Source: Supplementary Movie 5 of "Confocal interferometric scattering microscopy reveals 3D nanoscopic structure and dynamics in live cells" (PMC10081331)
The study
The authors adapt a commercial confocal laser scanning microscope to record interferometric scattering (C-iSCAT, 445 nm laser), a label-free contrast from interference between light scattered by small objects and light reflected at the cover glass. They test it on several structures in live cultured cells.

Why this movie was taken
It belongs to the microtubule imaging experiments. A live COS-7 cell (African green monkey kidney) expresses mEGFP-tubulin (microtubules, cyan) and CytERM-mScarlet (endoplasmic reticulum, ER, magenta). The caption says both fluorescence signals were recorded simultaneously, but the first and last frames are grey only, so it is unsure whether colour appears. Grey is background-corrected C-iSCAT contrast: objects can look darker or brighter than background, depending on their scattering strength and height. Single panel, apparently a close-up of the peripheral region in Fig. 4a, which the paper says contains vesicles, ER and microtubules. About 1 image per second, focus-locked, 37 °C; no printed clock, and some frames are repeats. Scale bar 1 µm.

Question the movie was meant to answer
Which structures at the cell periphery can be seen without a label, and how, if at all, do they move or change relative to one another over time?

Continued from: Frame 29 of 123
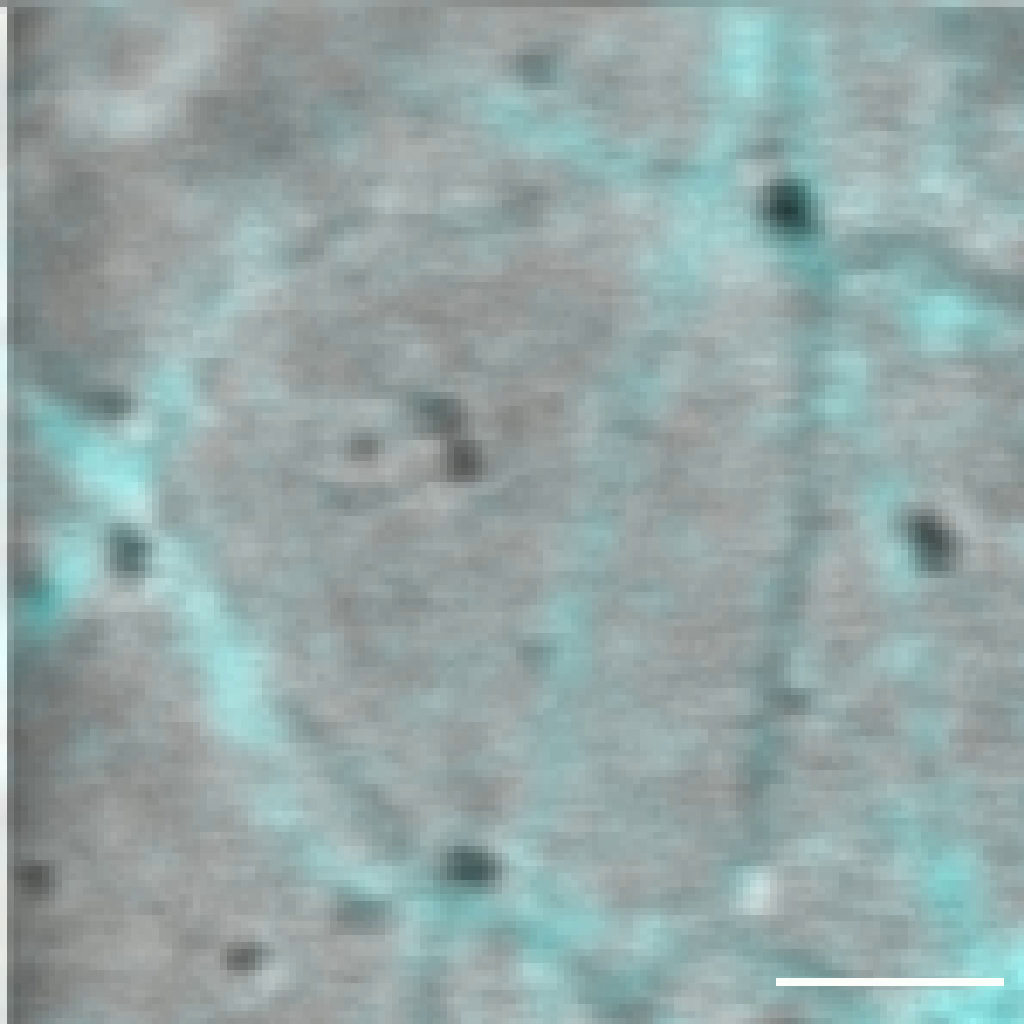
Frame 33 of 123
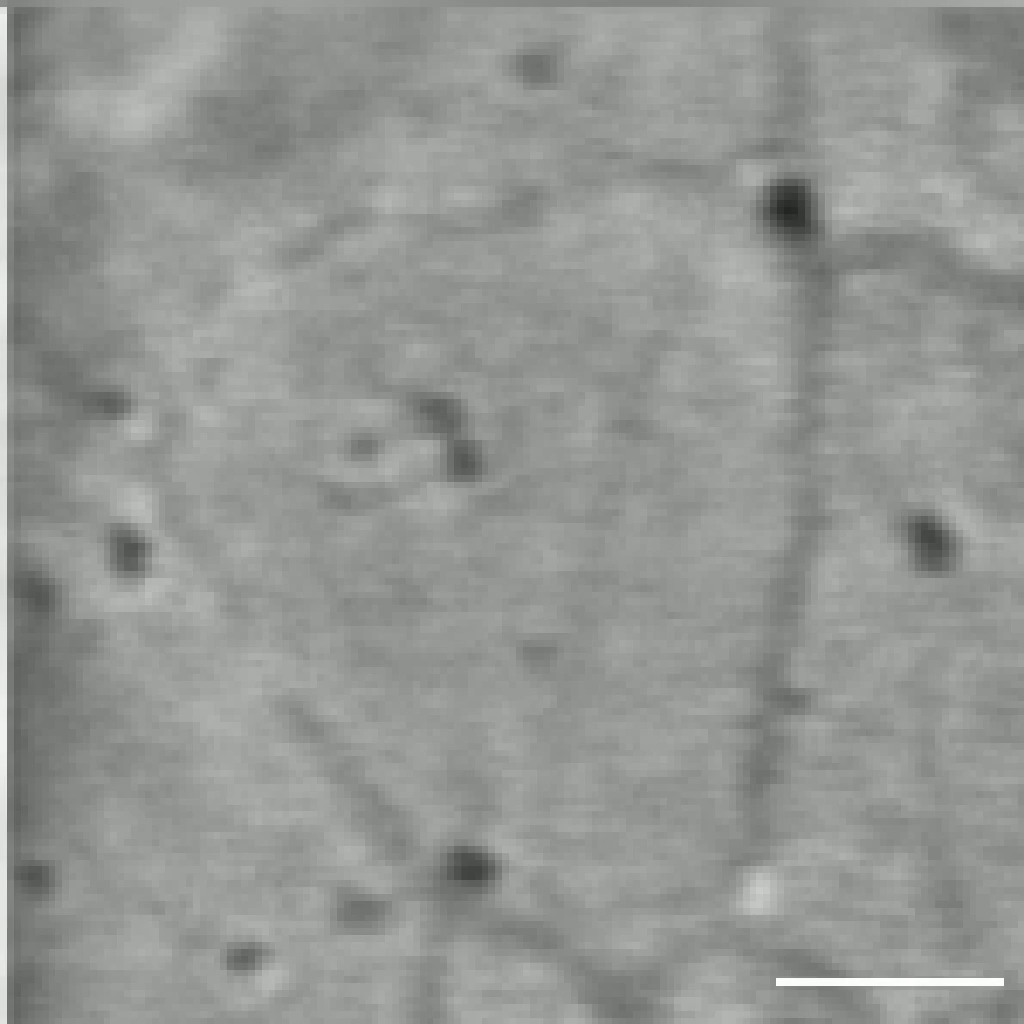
The microtubules, ER and vesicles show no change: every particle and strand keeps its place, so this is almost certainly the same recorded moment with mEGFP-tubulin hidden. It adds nothing on transport or tethering.

The bare scattering does show how unevenly microtubules appear without a label. The one crossing the polygon leaves a faint, broken dark line, on average about 40% as strong as the long ER tubule, so it does scatter enough to be followed once its route is known. The strong tubulin band on the lower left has no matching dark strand, only a broad, slightly lighter area that may be background. Yet the faint upright line remains traceable where tubulin was patchy. Tubulin brightness therefore does not predict scattering contrast here; height above the cover glass probably matters, since it sets whether interference darkens, brightens or cancels.

Below the lower vesicle, dark strands persist where tubulin also ran, so ER and microtubules may share that route, and scattering alone cannot assign them.

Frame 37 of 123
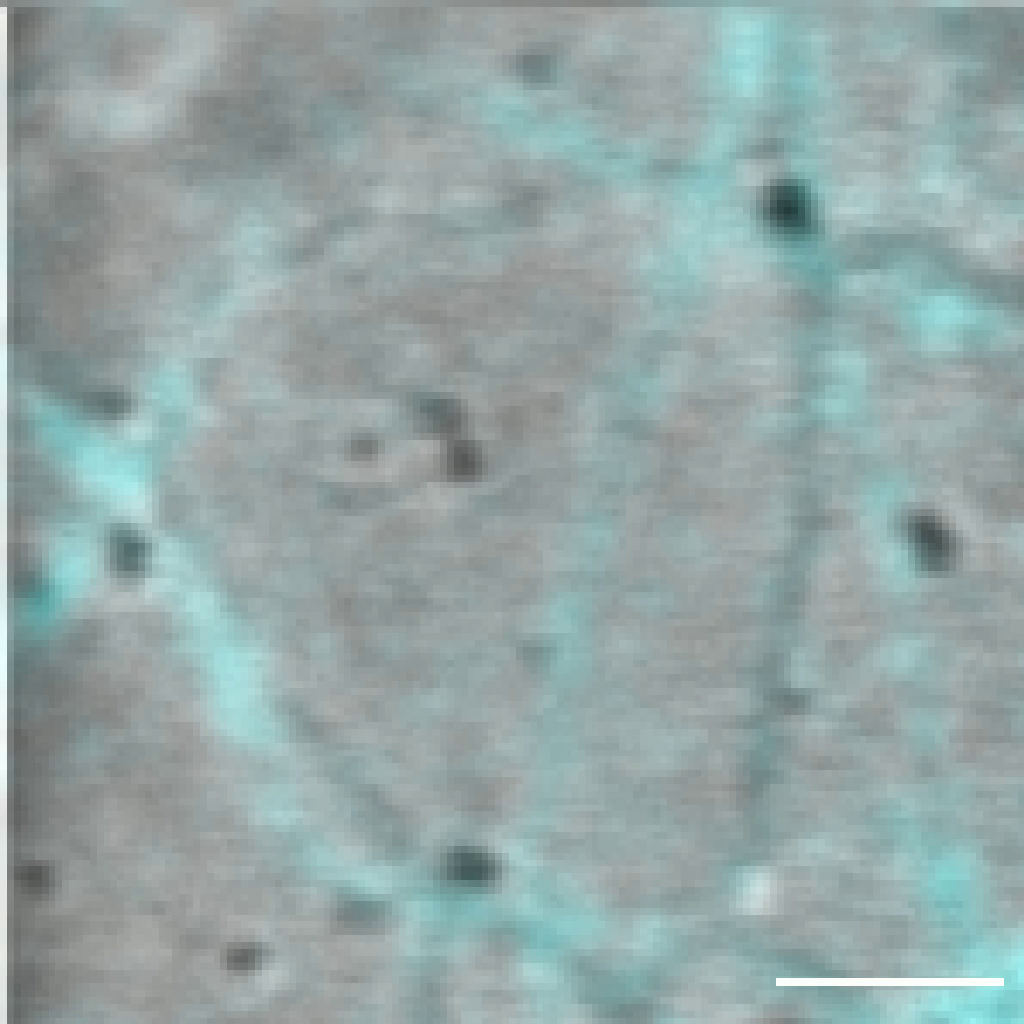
The microtubules, ER and vesicles again show no change: the particles and strands keep their places, so this is almost certainly the same recorded moment with mEGFP-tubulin restored. It still shows no transport.

The overlay does strengthen the case that a microtubule and the straight ER segment are truly separate. Their gap varies, roughly 0.1 to 0.3 µm, before the tubulin band reaches the ER junction by the lower vesicle. The overall shift I inferred from CytERM would slide a signal mainly along this segment rather than sideways off it, so it explains little of the gap, unless the tubulin channel is shifted differently. The two therefore probably run side by side and meet, at least in projection, at that junction.

At the other end of this band, a small vesicle sits where tubulin tracks converge. A carrier there could switch tracks or pause, as reported at microtubule crossings elsewhere, but only movement would show that.

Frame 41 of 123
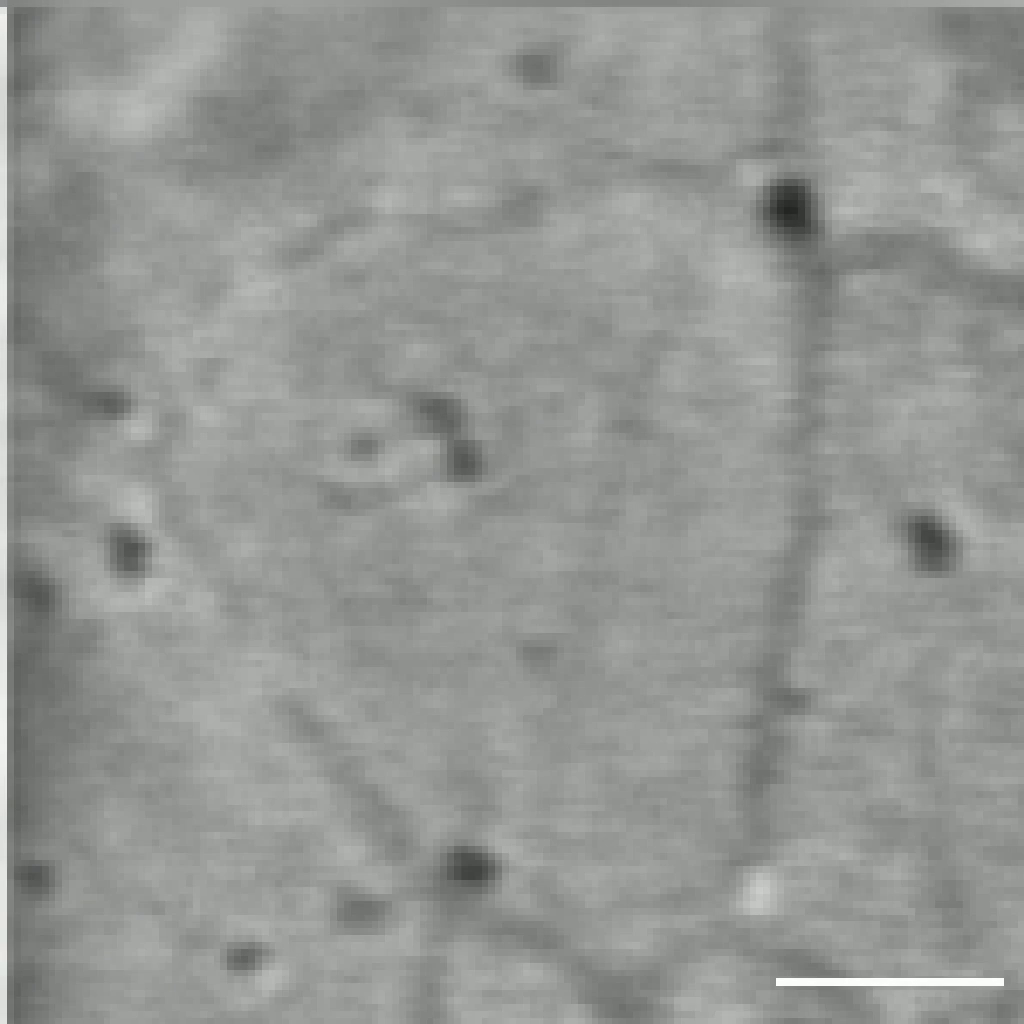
The microtubules, ER and vesicles again show no change: every particle and strand matches, so this is almost certainly the same recorded moment with mEGFP-tubulin hidden. It adds no evidence of transport or of a pause at the convergence of tracks.

Without the label, a second dark particle stands out about 0.4 µm from the small vesicle there, where the side arm of tubulin passed over it. It is probably another vesicle on or beside a microtubule, although it lies at the edge of the view and overlap cannot show attachment. The small vesicle itself has lighter patches around it, probably interference fringes, and the lighter one above it partly underlies the bright tubulin patch. Tubulin there may therefore be less concentrated than the overlay suggested.

A barely darker trace leads from this vesicle toward the straight ER segment. It could be a continuing ER tubule or the microtubule, but it hardly exceeds the cytoplasmic texture.

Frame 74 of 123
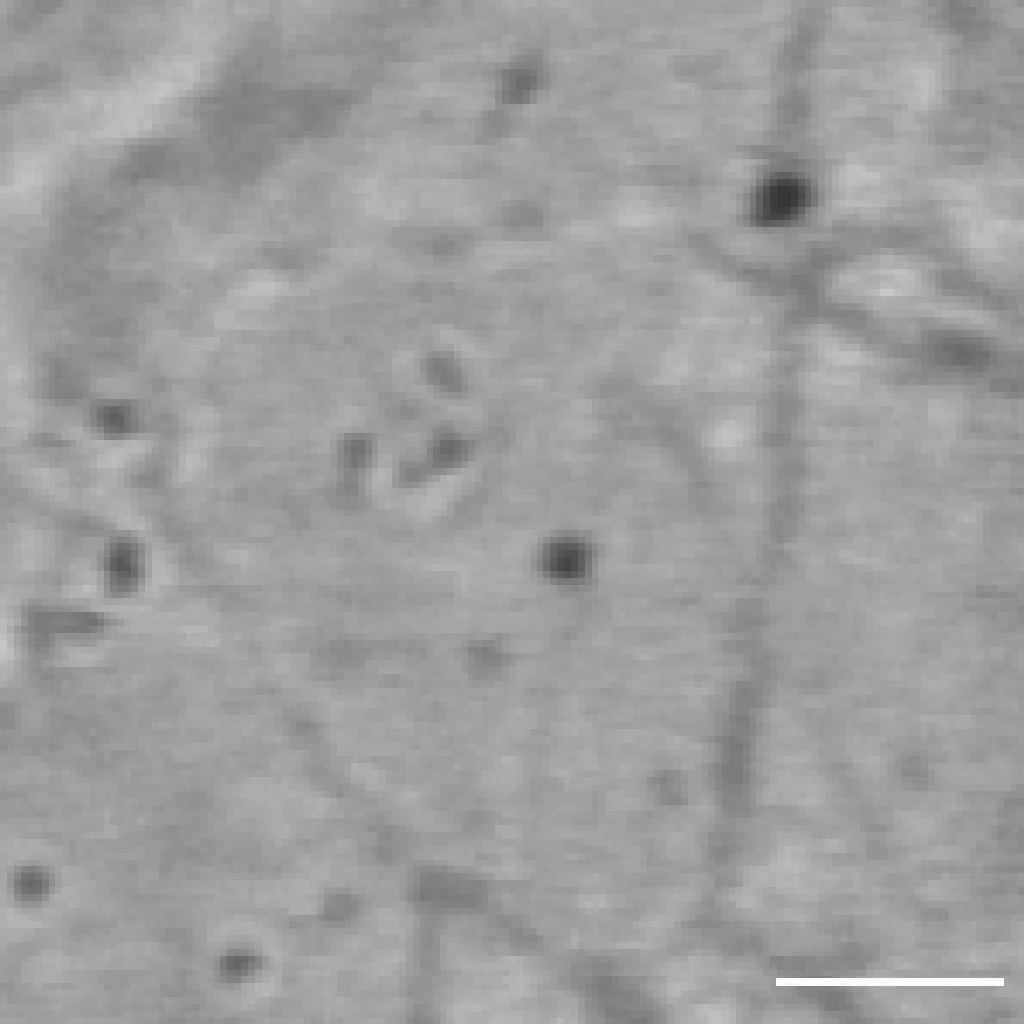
The cell is now visibly in motion, about eight seconds after the still moment. That moment was also shown with CytERM and mEGFP-tubulin together, confirming that one microtubule crosses the polygon where no ER runs. The vesicle at the lower ER junction edges roughly 0.25 µm into the polygon, jumps about 0.75 µm in one image, waits for two, then moves another 0.4 µm. Its path runs beside that microtubule's starting position, so the bursts fit motor transport, although tubulin was recorded only at the start. It was not lastingly tethered to the junction.

The right-hand vesicle also jumps about 0.7 µm along the patchy tubulin line toward the darkest vesicle, then is no longer seen separately. The darkest vesicle pales and slips about 0.2 µm onto the curved branch's junction, then probably returns.

There the upper polygon strand's meeting point shifts about 0.5 µm down the long tubule, supporting two separate junctions; junction sliding is known in peripheral ER (PMC11494354). A second strand with a dark swelling now runs below the curved branch, probably new or newly visible ER. Several left-hand particles barely move, so this is not whole-cell drift.

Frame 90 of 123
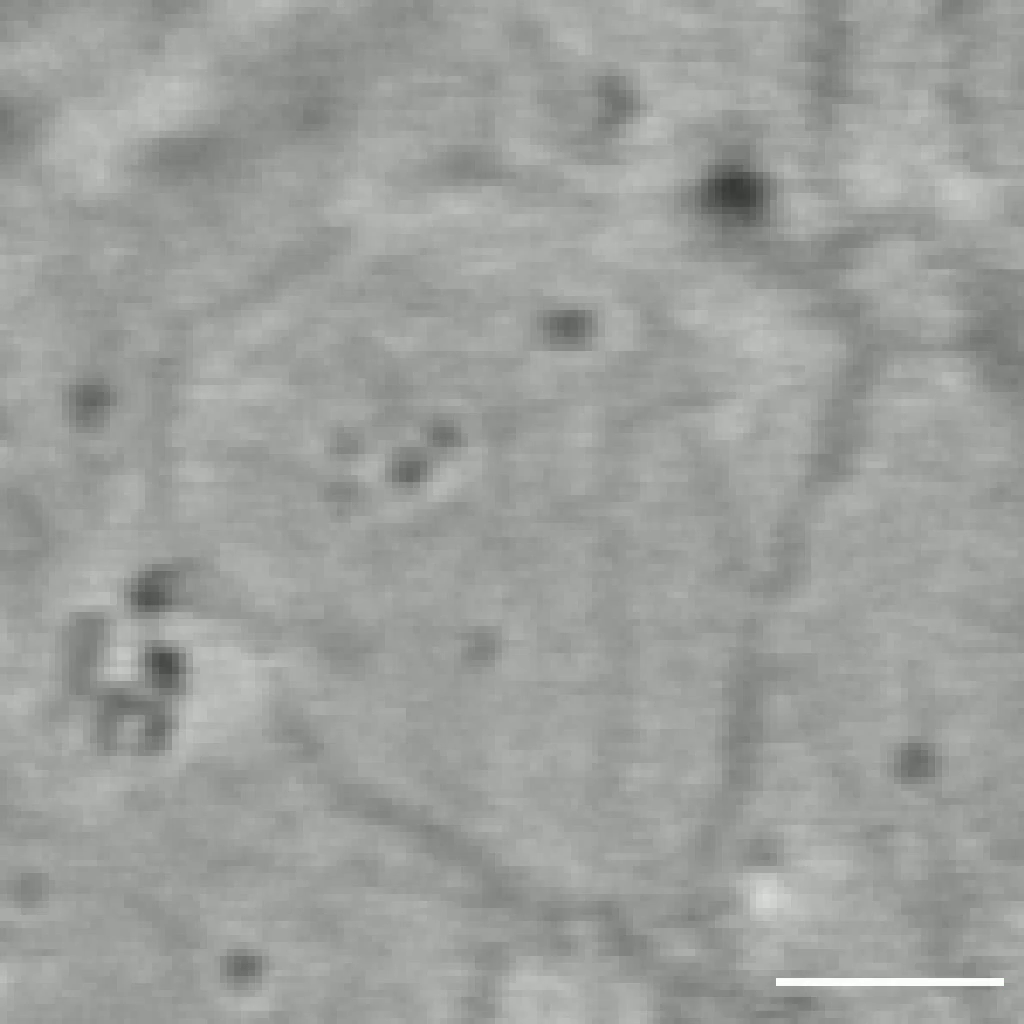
The ER polygon keeps its general layout while its junctions slide and its tubules bend, and vesicles switch between pausing and sudden moves. The lower junction shifts about 0.5 µm toward the foot of the long tubule, mostly early. The upper part of that tubule bows outward more gradually, probably pulled by its side branches. A curved left side becomes clearer, then fades again, supporting the idea that ER there lies near a height of weak contrast.

One central vesicle apparently leaves its group early, then nearly stops; its neighbours and the lower-left vesicle barely move. The darkest vesicle stays at its ER contact region until late, then shifts roughly 0.3 µm to one side, so it was not fixed there, although it still lies close to ER. On the left, several particles crowd into a changing cluster, perhaps interacting endosomes, though interference complicates counting.

The dark vesicle inside the polygon is gone within one image, and about ten images later a similar one shows for a single image near the same place. It lies beside a faint upright line close to where tubulin crossed the polygon at the start, so this route may carry several vesicles, with passes too fast to follow at one image per second.

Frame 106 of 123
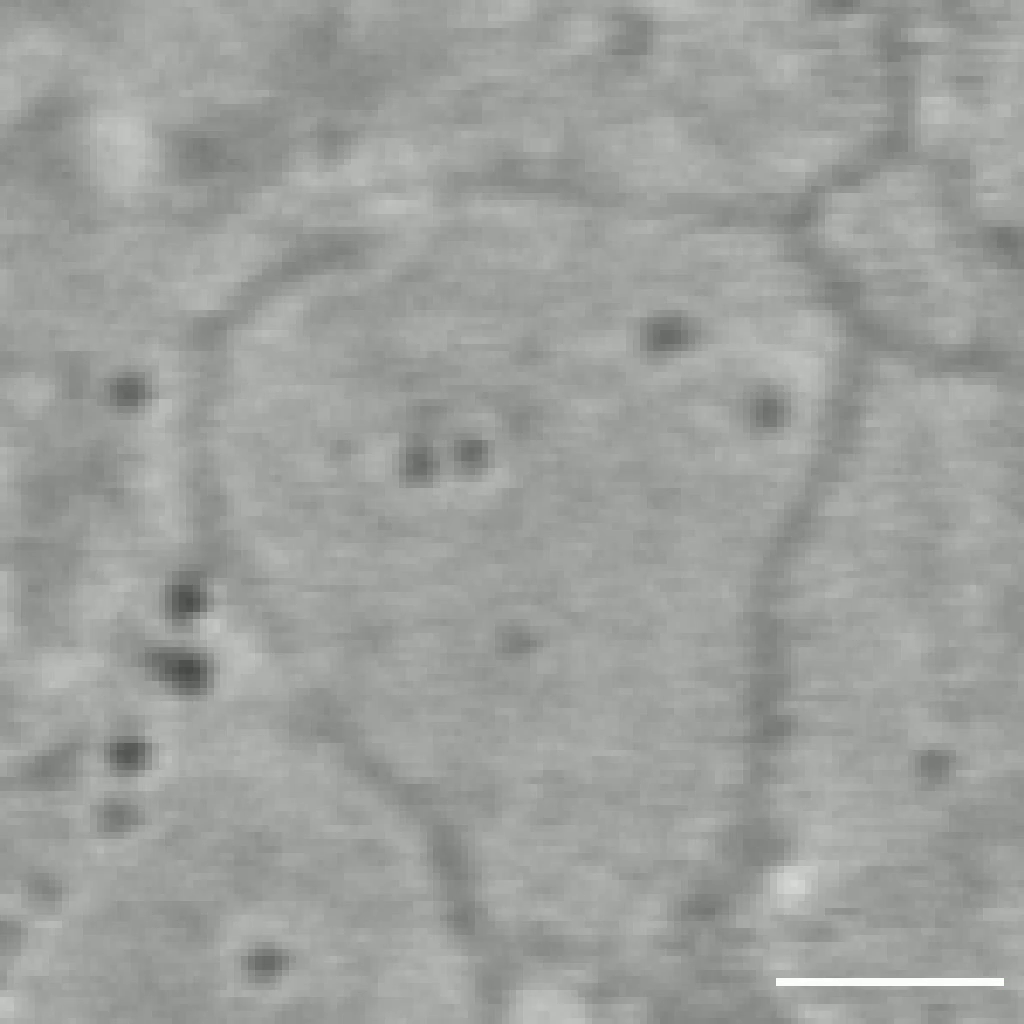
The ER rewires where the darkest vesicle had been. The vesicle does not fade: within two images it travels about 1 µm and swings back onto the long tubule at the upper edge of the view. A wider view of the same recording shows it waiting on or beside that tubule, so it left one ER site but may have kept to the same ER.

The membrane it left soon forms a small loop, perhaps drawn out by the departing vesicle. Over roughly six images the loop tightens until its opening is barely resolved. It then either closes or opens into the larger loop beside it. Tension is known to slide ER junctions and shrink such loops until they vanish (PMC11494354), which favours closure. The reconnected upper side now meets the long tubule there.

At the lower junction, the left-hand tubule retreats roughly 0.5 µm, partly reversing its earlier slide, and bows late. The polygon's left side becomes clear and stays visible, so this tubule probably persisted while its height changed.

One vesicle inside the polygon moves about 0.4 µm toward the long tubule, mostly early, then pauses. Another emerges faintly nearby, darkens and stays; it may have changed height. The left cluster opens into a column of separate vesicles, so it was not one fused body, perhaps spread along the microtubules seen there earlier.

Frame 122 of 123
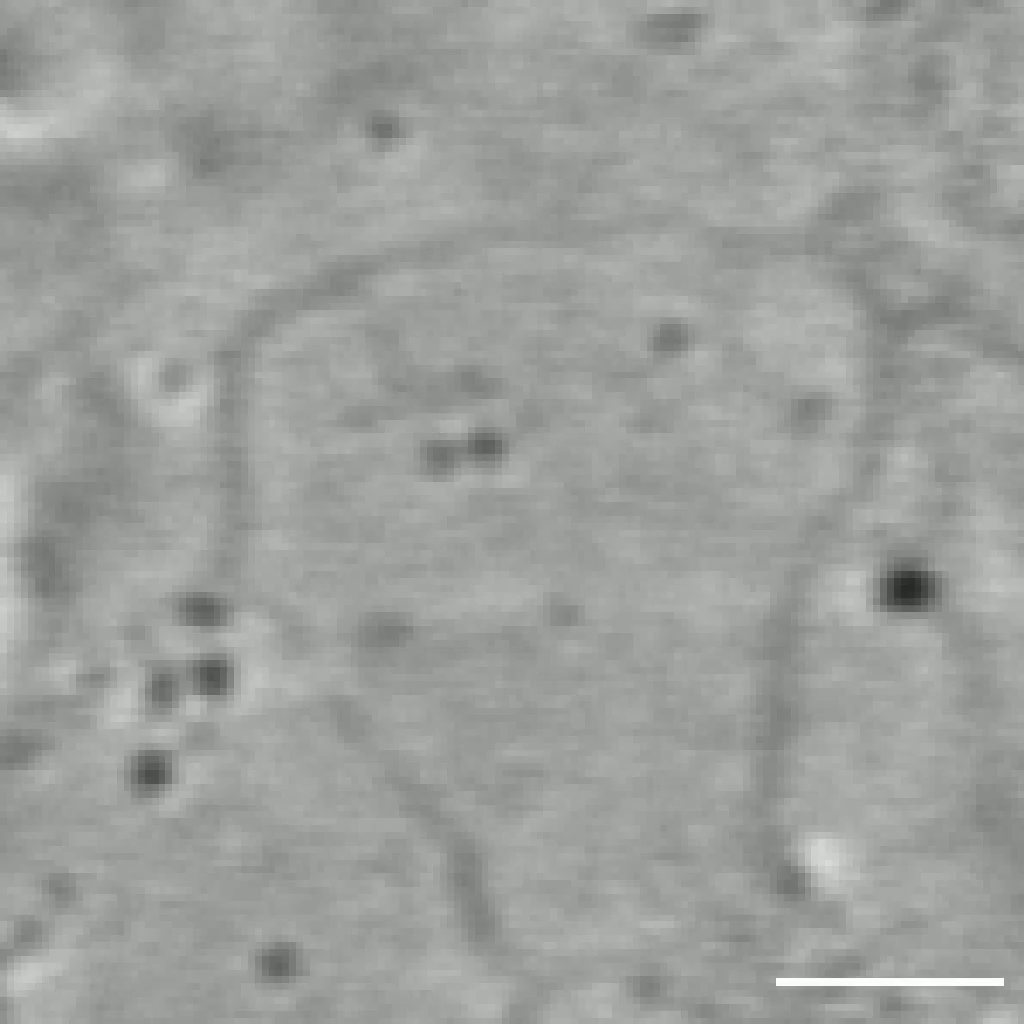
A vesicle in transit seems to tug the ER as it passes, then stops, while the polygon survives. It is probably the darkest vesicle returning: in a wider view of the same recording, that vesicle waits by the long tubule just beyond this close-up and vanishes there in the very image in which a large dark vesicle appears, smeared, at the side junction about 1.8 µm away. From there it travels about 1 µm within three images and parks beside the tubule, near where a microtubule ran at the start. That burst and stop fits motor transport.

The long tubule bows out to meet the vesicle, and in the next image a second strand also trails down to it, apparently from the side branch. Both then let go, leaving a sharp kink that straightens over a few images. The vesicle therefore probably towed ER briefly through a contact; ER is known to be drawn by moving endosomes and lysosomes (PMC11494354), although independent ER sliding could look similar.

The polygon's upper side settles inward and becomes one continuous arch with the left side. The tubule leading away above it fades, by retraction or a height change. The foot of the long tubule shifts about 0.3 µm, while the central vesicles stay paired.

